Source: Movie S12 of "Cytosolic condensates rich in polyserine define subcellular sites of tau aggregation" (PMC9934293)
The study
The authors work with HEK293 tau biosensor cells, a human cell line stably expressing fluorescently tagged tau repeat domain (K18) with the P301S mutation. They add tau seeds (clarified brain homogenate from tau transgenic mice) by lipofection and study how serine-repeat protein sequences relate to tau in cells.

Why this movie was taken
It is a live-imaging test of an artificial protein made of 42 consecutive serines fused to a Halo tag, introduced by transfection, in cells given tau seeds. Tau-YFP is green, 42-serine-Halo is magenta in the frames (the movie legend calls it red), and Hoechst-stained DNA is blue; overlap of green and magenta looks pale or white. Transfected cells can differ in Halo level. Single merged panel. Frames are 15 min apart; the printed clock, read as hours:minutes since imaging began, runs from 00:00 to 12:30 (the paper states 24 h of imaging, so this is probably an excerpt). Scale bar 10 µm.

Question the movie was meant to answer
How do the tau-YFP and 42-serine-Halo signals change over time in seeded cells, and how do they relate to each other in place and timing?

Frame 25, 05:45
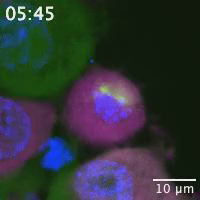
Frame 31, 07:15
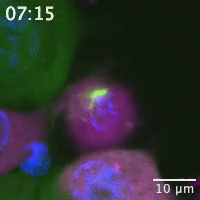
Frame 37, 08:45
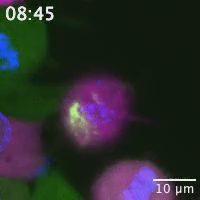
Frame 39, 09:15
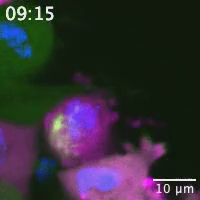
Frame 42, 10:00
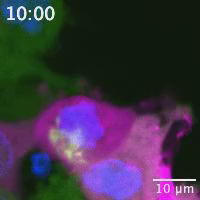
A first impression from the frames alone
Tau inclusion opens into a fibrous mesh during the mitosis-like state and recompacts in interphase. Seen: a dense body at 05:15 becomes a dense part with curved threads fanning to the cortex between 06:45 and 09:00, stays a mesh at 10:00-10:15, then packs into a dense wedge and block by 10:45-11:45. Diffuse tau-YFP is already very low during the last step, so new recruitment is unlikely to explain it all. Inference: a bundled inclusion may be held compact by interphase machinery (microtubule-based transport, intermediate filaments, nuclear pressure) and loosen when this is remodelled in mitosis, or spindle forces or mitotic phosphorylation may tease it apart. Loosening could expose fibre ends and generate new seeds. Rotation and focal shift are serious alternatives.

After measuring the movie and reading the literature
Tau clump looks threadier in a rounded cell
In one cell, a bright tau clump looks like a thready patch while the cell is rounded in apparent mitosis and a bright block again afterwards, but most of this fits the clump moving out of and back into a single, over-bright focal slice rather than opening and repacking.

This rests on one inclusion in one cell, and the test that would decide it, a z-stack with unsaturated exposure, cannot be run on the movie. A cell carrying a large tau clump rounds up at 05:45, keeps condensed, untidy chromatin for about three and a half hours, then flattens with a nucleus re-formed beside the clump. The first reader saw the clump open into a mesh and pack again. The pictures do run in that order: bright body, streak with curved threads, mottled mesh, wedge and block.

The meaning is not supported. The dense body is not seen to come apart. In the single frame when the cell rounds, its area falls from 827 to 344 pixels and its signal by nearly two thirds; half an hour later a fifth is left. What remains at 05:45 is largely blurred. Dissolved tau does not rise to account for the loss, and a neighbouring green cell keeps its brightness. I infer that the material left the optical slice; the methods passages mention no z-stack. A strand over the nucleus was visible before rounding.

Repacking is not shown either. From 10:15 to 11:45 the area above a fixed threshold rises from 720 to about 1,100 pixels and in-plane signal nearly doubles. Brightening alone would enlarge a thresholded area, so packing is unproven rather than excluded. Both dense phases are clipped: nearly half their pixels sit near the ceiling, against none at 09:30-10:30. Brightening and clipping mesh frames yields a block like the later one.

Some results go against me. Texture is higher in most rounded frames, although it fails on a visible mesh frame. The threads fan out progressively, and the mesh lasts into respreading. Dissolved tau is already low at the end, so recruitment is not shown as the source of the gain.

None of the five other movies opened shows an established large clump followed through mitosis in the frames sampled. In one, S7, a clump beside an interphase nucleus goes from holed mesh to solid rod and later looks loose, without rounding.

Fig. 5E ends at 05:15, before the event, and the passages read do not discuss it. The nearest paper opened follows tau clumps through mitosis in biosensor cells without, in the passages read, describing this reshaping. Real loosening remains possible at about one in ten.

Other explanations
1. Real mechanical loosening in mitosis with later repacking (about 13%). For: progressive fanning of threads, higher texture while rounded. Against: a strand precedes mitosis; the dense body vanishes rather than unravels; no shrinkage measured on 'repacking' (fixed threshold, so weak evidence). No cytoskeletal marker, so mechanism is untested.
2. Growth of new tau fibres on the inclusion (about 12% as main cause). For: diffuse tau falls from 23 to about 10 while threads appear; one S7 inclusion fills in from mesh to solid in interphase. Against: diffuse tau is about 4-11 throughout 10:15-11:45 with no clear drop matching the in-plane gain of about 98,000 units; new synthesis cannot be excluded.
3. Partial dissolution and reassembly (about 3%). Against: diffuse tau never rises.
4. Stage defocus or lamp change (about 2%). Against: the green neighbour is steady and neighbouring nuclei stay detailed at 05:45.

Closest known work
Nearest: PMC12934672 (passages read): tau biosensor cells; in about 20% of cells with nuclear aggregates a cytoplasmic aggregate forms, the cell passes mitosis and nuclear aggregates follow. Same: cytoplasmic tau inclusion followed live through mitosis. Differs: nothing in the passages read about a mesh or recompaction. Left as new here: only the unproven reshaping of one inclusion.
PMC1750924 (passages read): polyglutamine aggresomes in HEK293 cells go through mitosis at one spindle pole; cells with multiple inclusions were mostly seen in early phases. Differs: protein, and no opening reported in the passages read.
PMC12143881 (passages read): ER-luciferase aggregates are cleared through mitosis and cytokinesis. Differs: ER cargo, and loss rather than reshaping.
PMC11910105 (passages read): tau aggregates inherited through HEK293 division; no shape change in those passages.
PMC7882582 (opened, no match for shape or mitosis words). PMC4833329 (abstract only): excess tau impairs mitosis.

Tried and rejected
Local texture (high-pass SD over mean): values above run against my reading at face value, but clipped bodies are smooth by construction and the visible mesh at 10:15 scores only 0.079, so the measure fails its own positive control. Hole fraction: about zero in all frames, including visible mesh, so uninformative. Halo/tau colour ratio of bright pixels: 0.89 before, 0.76-0.79 at 06:30-07:45, 0.94 after; it could mean a Halo-poor part is in section, but green clipping biases it, so it is not used. Footprint at half of each frame's own maximum was not run. A first diffuse-tau mask merged with the neighbour after 09:00 and was replaced; late ROIs are still small and variable. Whether the cell divided is unresolved: chromatin lies in two groups at 09:00, then one nucleus is seen in the plane.

